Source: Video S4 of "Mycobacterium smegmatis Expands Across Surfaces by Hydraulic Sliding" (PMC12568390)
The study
The authors grow M. smegmatis, a non-flagellated mycobacterium, on soft 7H9 medium set with different gelling agents, and examine the structure and spreading of the colonies. On agarose the colonies are circular; on Noble agar (typically 0.2%) they form centimetre-long finger-like protrusions and are called digitate colonies.

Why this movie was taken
It is part of the basic description of how digitate colonies form; a companion movie shows a circular colony. It films one protrusion of a digitate colony by time-lapse light microscopy. The image is greyscale with no fluorescent marker described, so there are no colours to decode. Single panel, with black side bars and dark corners framing the field. The supplement gives a duration of 8 h (the main text mentions 12 h of observation). Frame interval, magnification, exact agar percentage and strain for this movie are not stated in the material available; no clock or scale bar is visible in the first and last frames.

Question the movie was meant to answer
How do the outline of the protrusion and the material inside and along its edges change over time, and is there visible growth or movement of bacteria?

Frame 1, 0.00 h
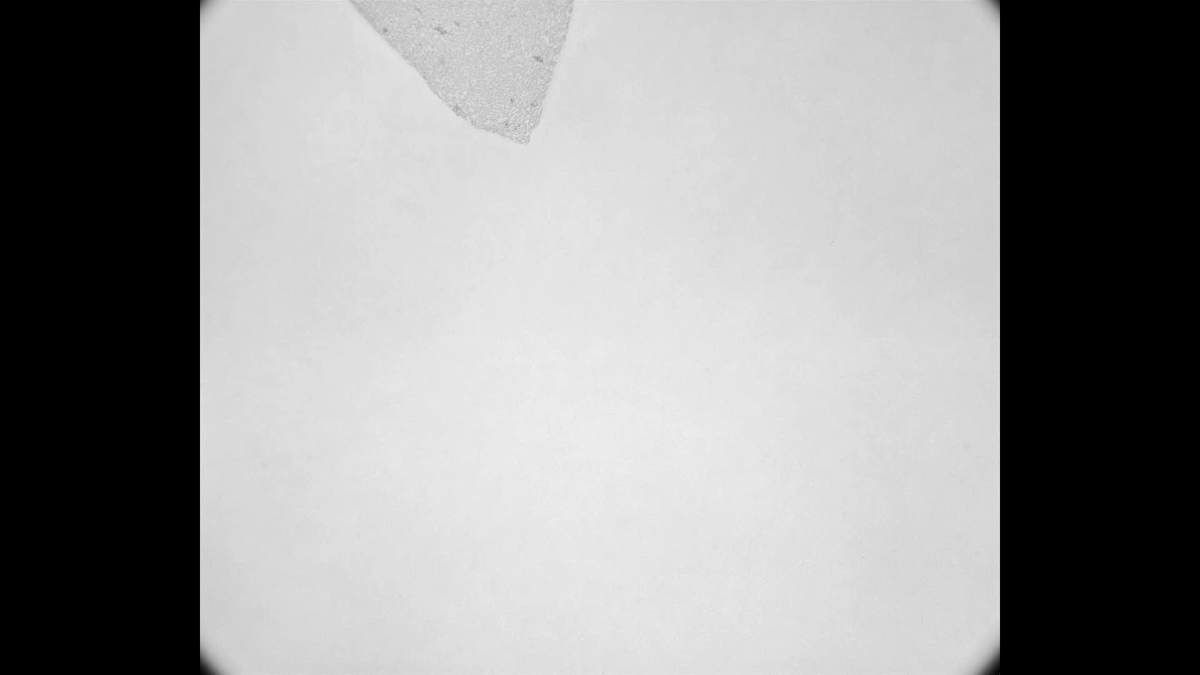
This protrusion is a packed sheet of *M. smegmatis*, rod-shaped bacteria that lack flagella and so cannot swim or swarm outward. In other work, mycobacteria spread on soft, wet gels by sliding: cells elongate from their poles and divide, the growing population pushes its neighbours outward, and glycopeptidolipids on the waxy envelope ease slip over the gel. Water drawn from the gel, and surface tension at the colony rim, probably influence how far that push carries and whether it is channelled into a finger. The movie asks whether this finger advances, and whether its cells grow in place, are pushed, or are carried by fluid.

At the start the finger ends in a blunt, lopsided wedge, and the cells fill it right up to a sharp boundary. The fine, rod-like grain and the even, pale contrast suggest a thin layer, perhaps one or a few cells deep, with scattered darker spots that are probably small cell clumps or local piling. No scouts or detached groups are visible on the gel ahead, so the population appears to hold together as one body, perhaps confined by a liquid film or by cell–cell adhesion. A single frame cannot show whether the tip is already advancing.

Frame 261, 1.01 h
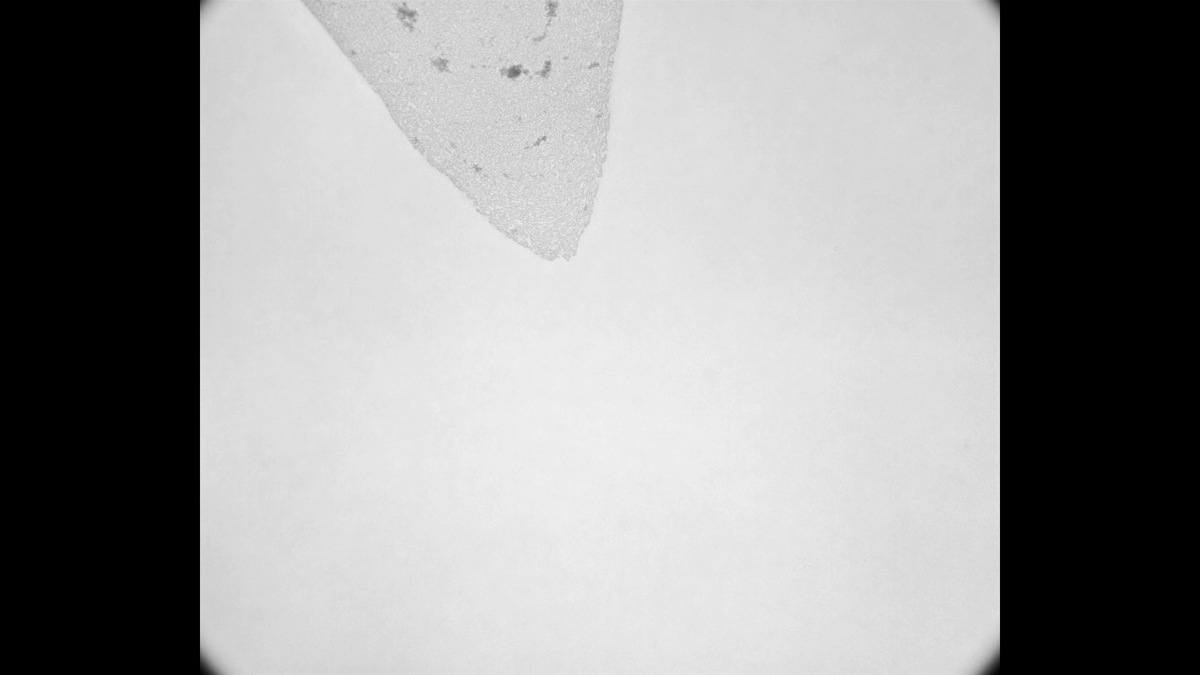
The finger is advancing, and its cells are being moved forward in bulk from behind rather than the tip growing on its own. Dark clumps act as tracers: they keep roughly the same shape and arrangement as they travel toward the tip, and larger ones enter from the colony side. These inner clumps outrun the front, shortening their distance to it while the finger widens, so the arriving cells probably fan out toward the flanks.

The visible sheet more than doubles in area within an hour. *M. smegmatis* typically doubles in about three hours, so division among the cells seen here cannot explain this; they must be supplied from upstream. Growth pressure accumulated over a long finger, fluid flow, or both could drive that supply, and these frames cannot separate them.

The advance slows, with later steps roughly half the first ones, and the pointed tip becomes blunter. Spreading the influx over a broader front may explain this. No cells visibly leave the sheet, which favours collective displacement over individual motility.

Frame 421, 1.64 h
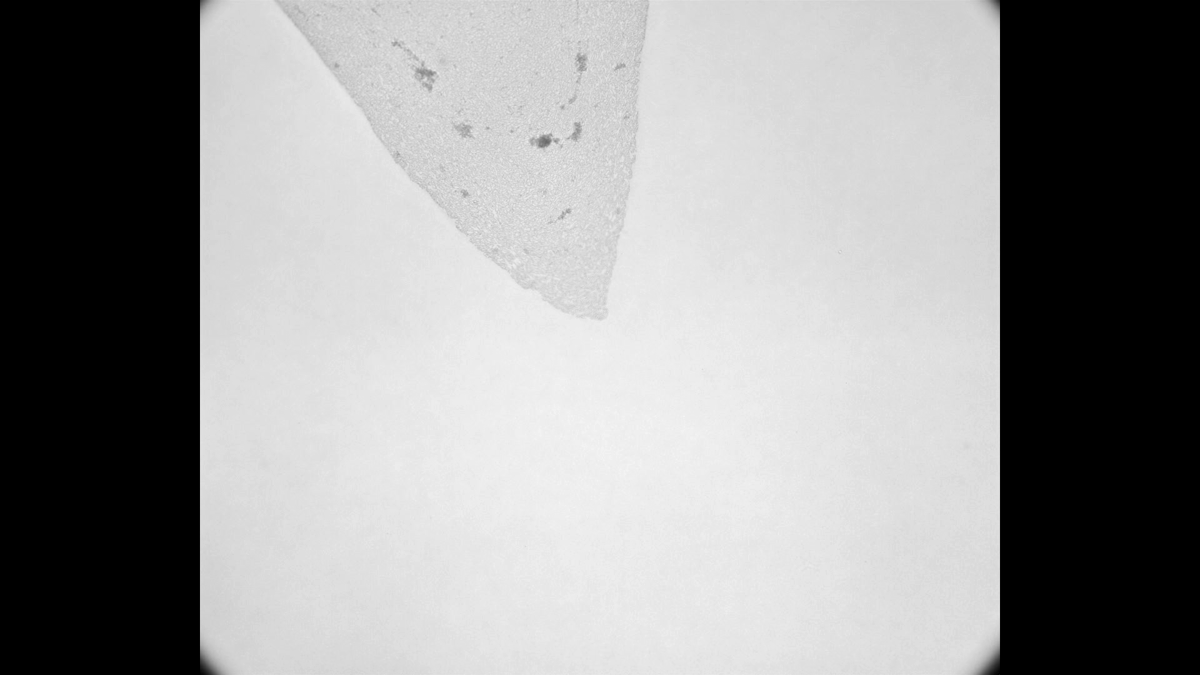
The finger is being fed by a central stream whose cells are pushed toward the tip and peel off sideways, which directly supports the fanning-out I guessed at earlier. Clumps along the axis advance at a nearly steady pace without changing shape. A small clump near the longer flank, which kept up with the stream for much of the first hour, loses most of its forward motion by about 1.2 h. It covers only about a third of the core's distance and drifts outward, so the flank captures cells from the stream. Specks beside the steeper flank move almost straight sideways. The sheet is therefore not sliding as a rigid raft: the faster core shears past slower margins, and neighbouring clumps separate slightly across the finger.

The tip keeps up at first, then falls to about two-thirds of the core's pace, so more of the arriving material is probably going into width. Drag or surface tension at the rim could hold back the front. Pale flecks among the cells behind the notched edge may be gaps where the sheet is stretched. Growth pressure and fluid flow both still fit.

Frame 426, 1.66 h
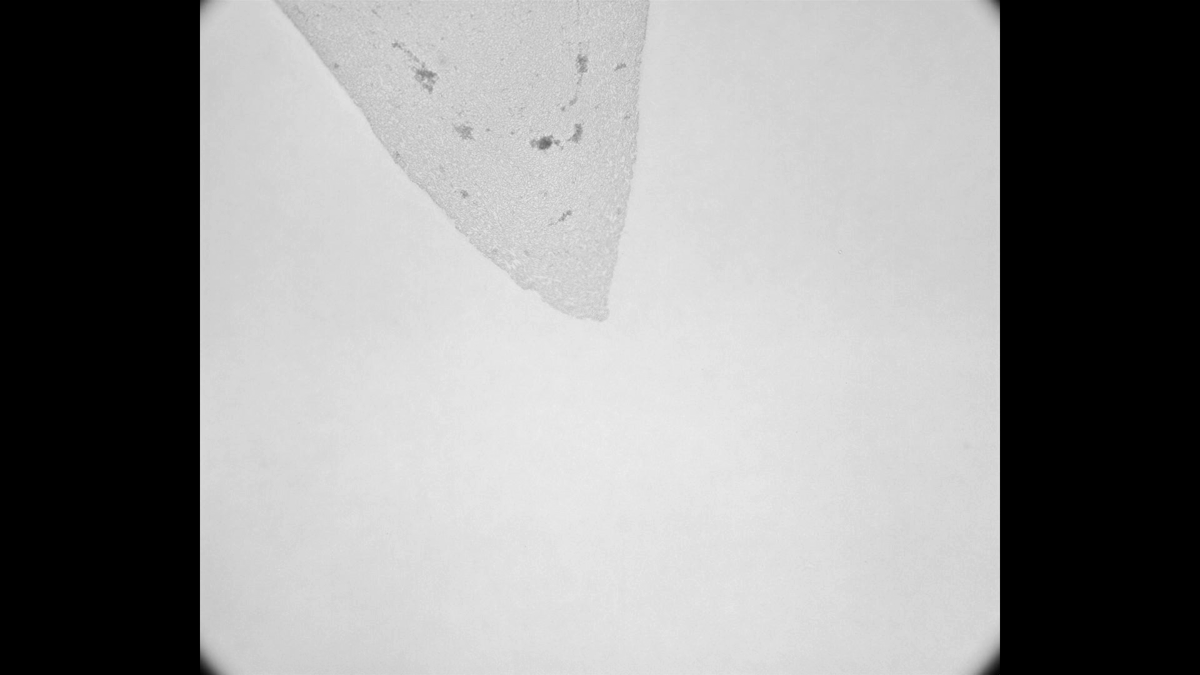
The finger changes little in this interval of about a minute, but it does not stand still. The axial clumps shift toward the gel by a small, resolvable amount, and clumps near the tip move about as far. The clump near the longer flank moves only about a quarter as far and slightly outward, and specks by the steep flank move purely outward, while the gel itself does not move. Even one minute therefore shows the core-led flow described earlier. The clumps keep their shapes and spacing, so the cells show no sudden surge, slip or rearrangement on this timescale. Transport in the sheet looks gradual rather than jerky here, although one short interval cannot rule out bursts at other times.

The gel ahead remains free of visible cells. Its slight dimming extends across the field and is probably a lighting change, so it is not evidence of a liquid film or a thin layer of bacteria spreading from the finger.

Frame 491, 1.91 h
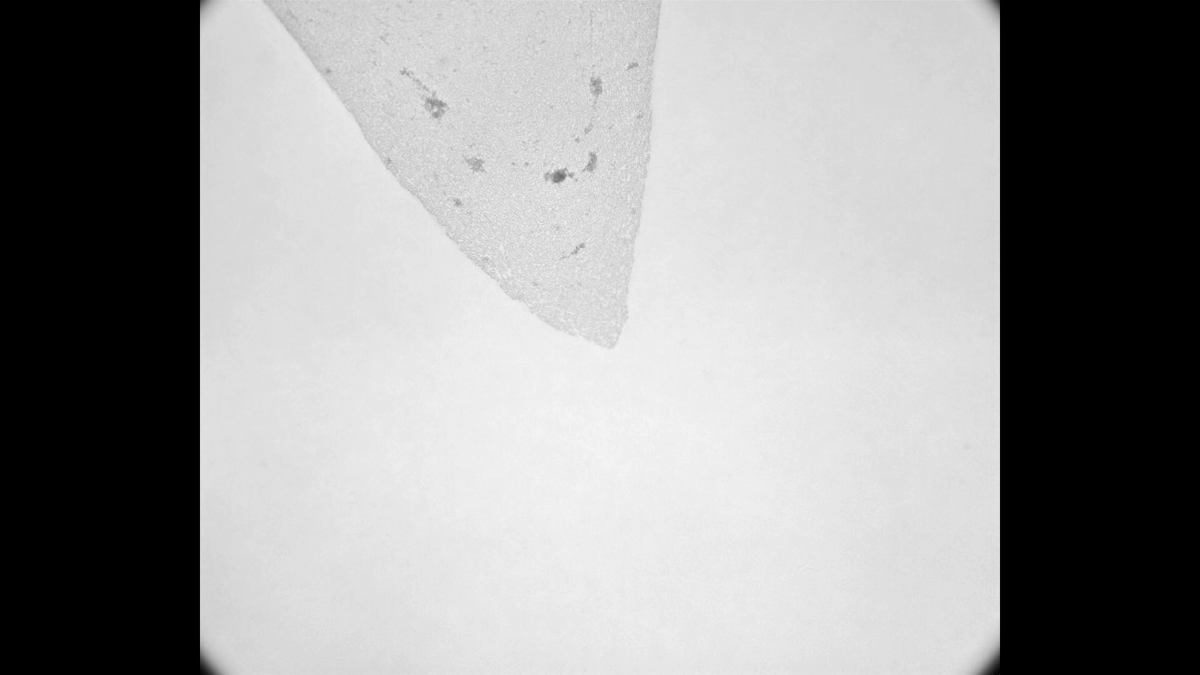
The central stream keeps feeding the finger, and the tip now nearly matches it: axial clumps move steadily forward and the apex covers about four-fifths of their distance, so its earlier lag was not a lasting stall. The blunt end becomes a sharper point as the notch beside it smooths out, suggesting that arriving cells are pushing out a previously held-back part of the rim. Local pinning by gel or surface tension, then release, is one guess.

Flow still diverges. Specks by the steep flank move almost purely outward, and the small clump near the longer flank drifts sideways. A string of specks trailing from a clump on the steep side lengthens as its end nearer the axis moves faster, showing that the sheet is sheared and stretched.

Visible area grows by about a sixth in 15 minutes, over twice what a three-hour doubling would give, so influx still dominates. Growth pressure and fluid flow remain unresolved.

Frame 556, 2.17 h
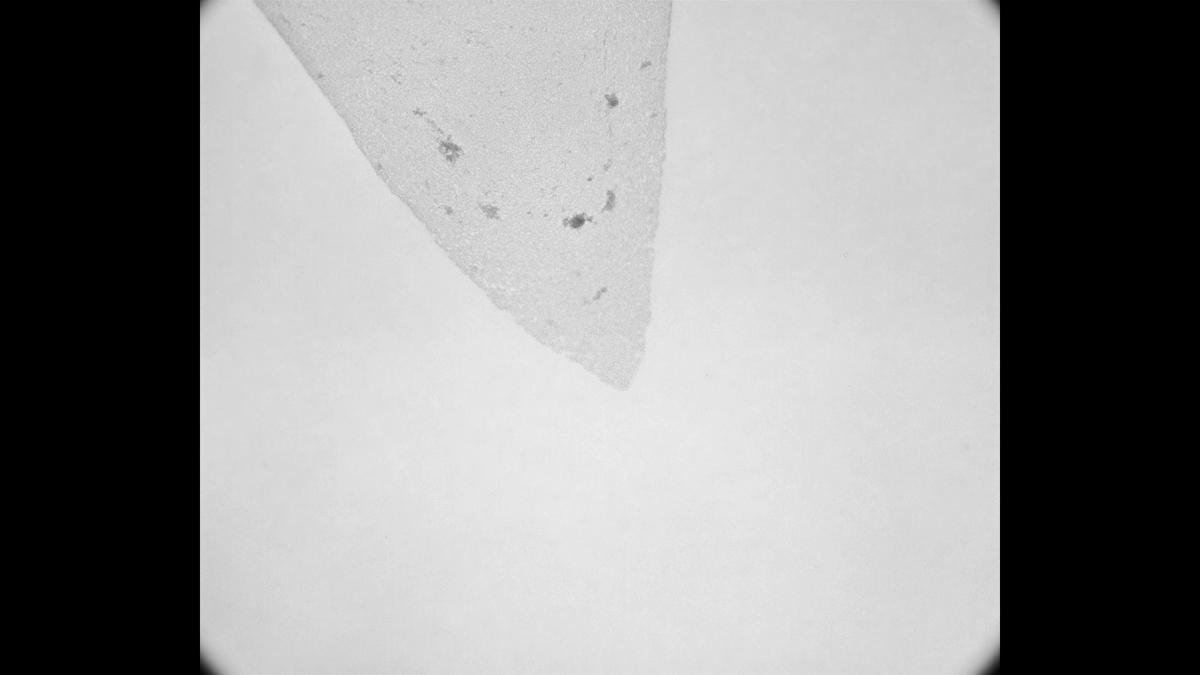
The finger speeds up, core and tip together, so the drive from upstream is probably rising or resistance at the front is falling. The large axial clump moves roughly one and a half times as far in the second half of the interval as in the first, so transport isn't as steady as it looked earlier. The tip covers nearly the same distance as the core in both halves and stays pointed, so the front now yields about as fast as cells arrive and is not being held back.

Shear is strongest at the steep flank: a clump there falls behind the crescent-shaped clump nearer the tip, and their separation grows by about a third. The clump near the longer flank covers only about a quarter of the core's distance and drifts outward. The clumps keep their shapes, so cells in each probably adhere to one another.

Visible area again grows by about a sixth in 15 minutes, which still requires influx. Faster fluid uptake or released growth pressure could each explain the acceleration.

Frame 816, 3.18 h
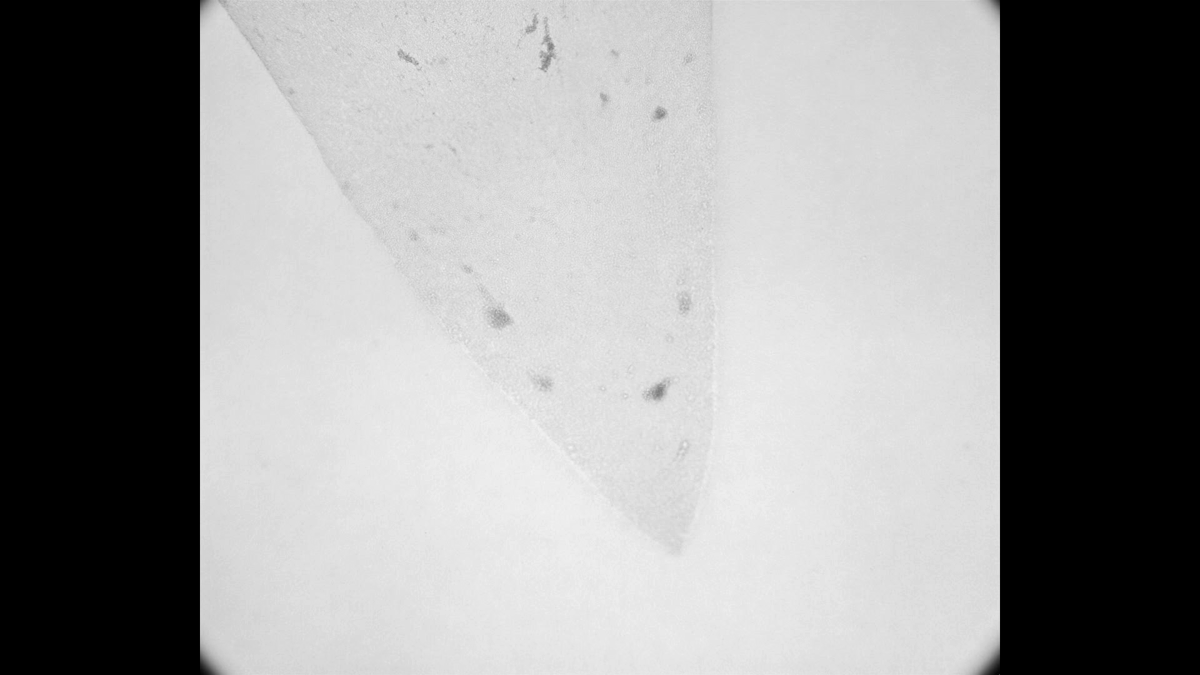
The finger keeps being fed from the colony, and the acceleration peaks early in this hour. The darkest clump runs fastest near 2.3 h, at about twice its pace before the speed-up, then slows continuously to a little over half that peak. Over the whole hour this clump, two clumps toward the longer flank and the tip all cover nearly the same distance, so the front third advances almost as one block. My earlier picture of a fast axial core needs widening: the fast stream reaches close to the longer flank near the tip.

The steep flank is meanwhile capturing cells. The crescent-shaped clump keeps about three-quarters of the darkest clump's pace until about 2.6 h, then loses most of its forward motion and drifts outward, while the darkest clump draws away ahead of it. A clump farther back by the same flank already moves almost purely sideways, and a speck on the longer flank drifts mainly outward. Margins therefore stay behind as sidewalls while the tip is carried on.

Area still grows by roughly half in an hour, about twice what a three-hour doubling predicts. New elongated clumps arriving from upstream confirm the supply. Clumps near the tip look softer probably through focus, so this isn't evidence of dispersal.

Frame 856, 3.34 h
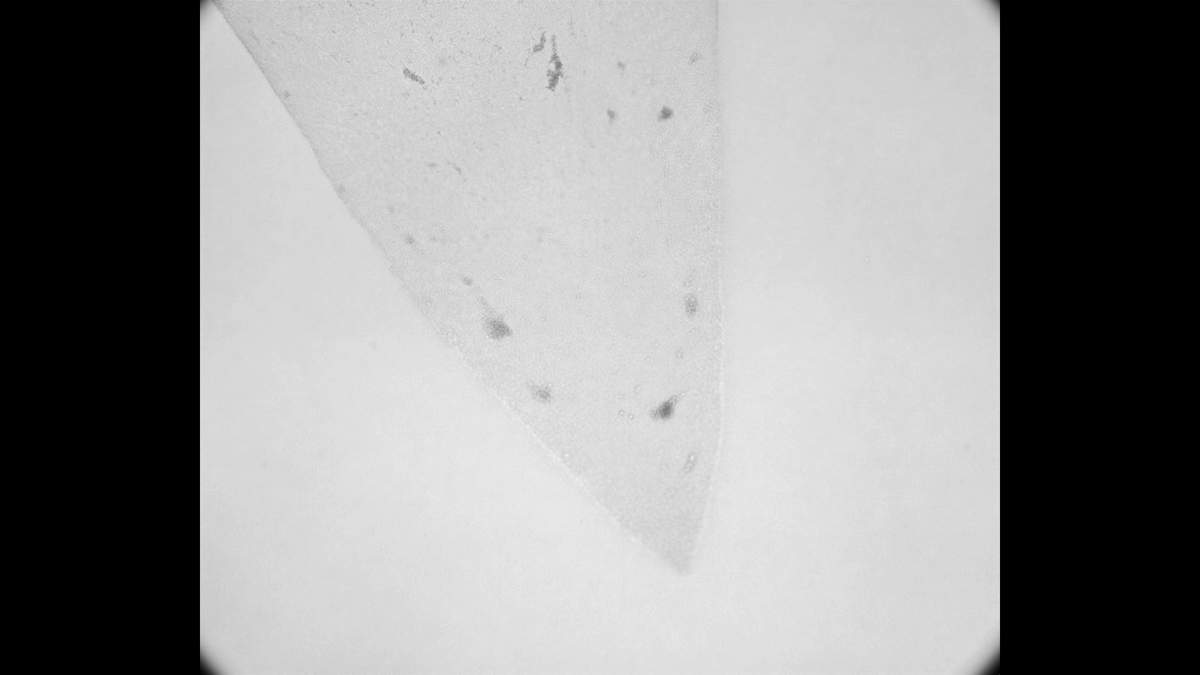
The finger is still fed by a fast core, and the shear boundary along its steep flank is now sharply located. A clump beside that flank moves almost purely outward, while its neighbour just inward advances about as far as the tip. The long clumps upstream, the darkest clump and the apex keep similar pace, with no clear surge or stall. Cells reaching the margins therefore probably stop advancing and widen the finger, while the core extends it.

Toward the longer flank, the two clumps I grouped into a front block cover only about 60% of the darkest clump's distance, so that block was not lasting. Specks nearer the rim drift outward.

Visible area grows by only about 5%, close to a three-hour doubling over ten minutes, so area alone no longer demands influx; the advancing upstream clumps still show it. No cells visibly leave the sheet, favouring collective displacement, whether by growth pressure, fluid flow or both.

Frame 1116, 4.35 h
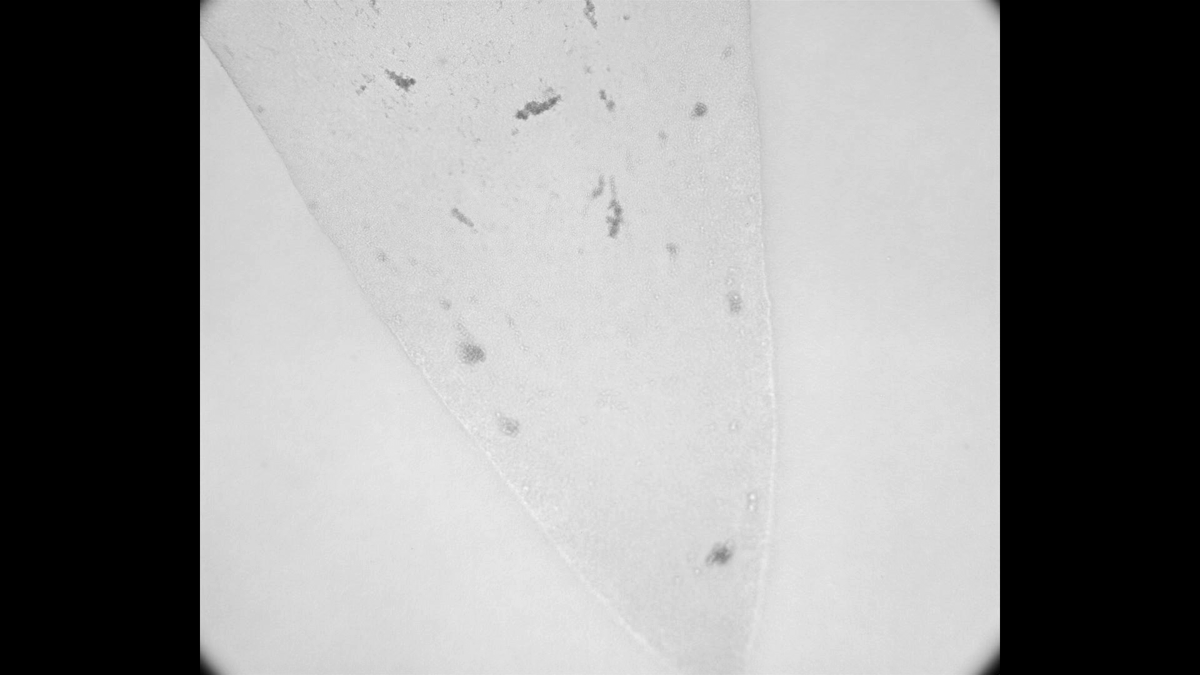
The finger is being extended from upstream, and it lays down its sides as its front passes. The capture I inferred earlier is now visible in a pale-centred clump near the steep flank. It moves at only about two-thirds of the darkest clump's pace at 3.5 h, slows further, and by about 3.9 h has lost nearly all forward motion and drifts outward with the rim while the darkest clump passes out of reach ahead. The two clumps from the former front block now move mainly outward toward the longer flank, their forward advance falling to about a fifth of the core's.

The core behaves almost rigidly along its length: the darkest clump and the long clump far behind it keep nearly the same spacing for an hour, although core clumps separate sideways by several per cent. Division between them therefore isn't lengthening the finger much. The core's pace is uneven: it is slowest near 3.4 h and nearly doubles at times, briefly around 4.15 h. Large clumps arriving at the same pace as the core confirm the upstream supply, whether growth pressure, fluid flow or both drive it.

The tip nearly keeps pace until it leaves view around 4.2 h, so total area no longer measures growth.

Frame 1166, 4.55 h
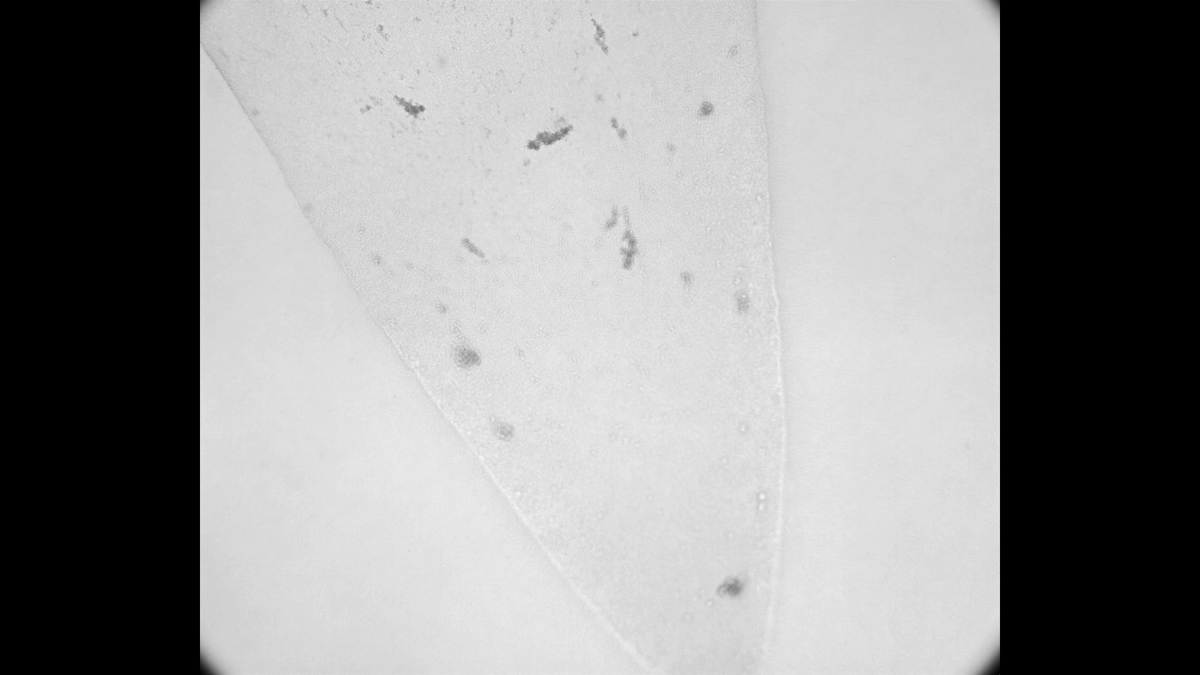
Cells in the finger's core keep sliding forward as a nearly rigid stream between sidewalls that have almost stopped advancing. The darkest clump and the long clump far behind it move together at a steady pace and change spacing by about 1% or less, whereas a three-hour doubling directed along the axis would add roughly 5%. The finger widens by about 4% midway along, and the clumps near its two flanks separate by a similar amount, so local division could supply this widening. Cells peeling off the stream could do so too.

Capture of the two clumps near the longer flank is nearly complete: their forward motion falls below a fifth of the core's. On the steep side, a speck between core and flank moves at an intermediate pace, showing a graded shear zone. That zone is narrower near the front, where pale spots beside the darkest clump move only outward. Stalled margins probably thicken behind the front as more cells join them, held by adhesion or gel drag.

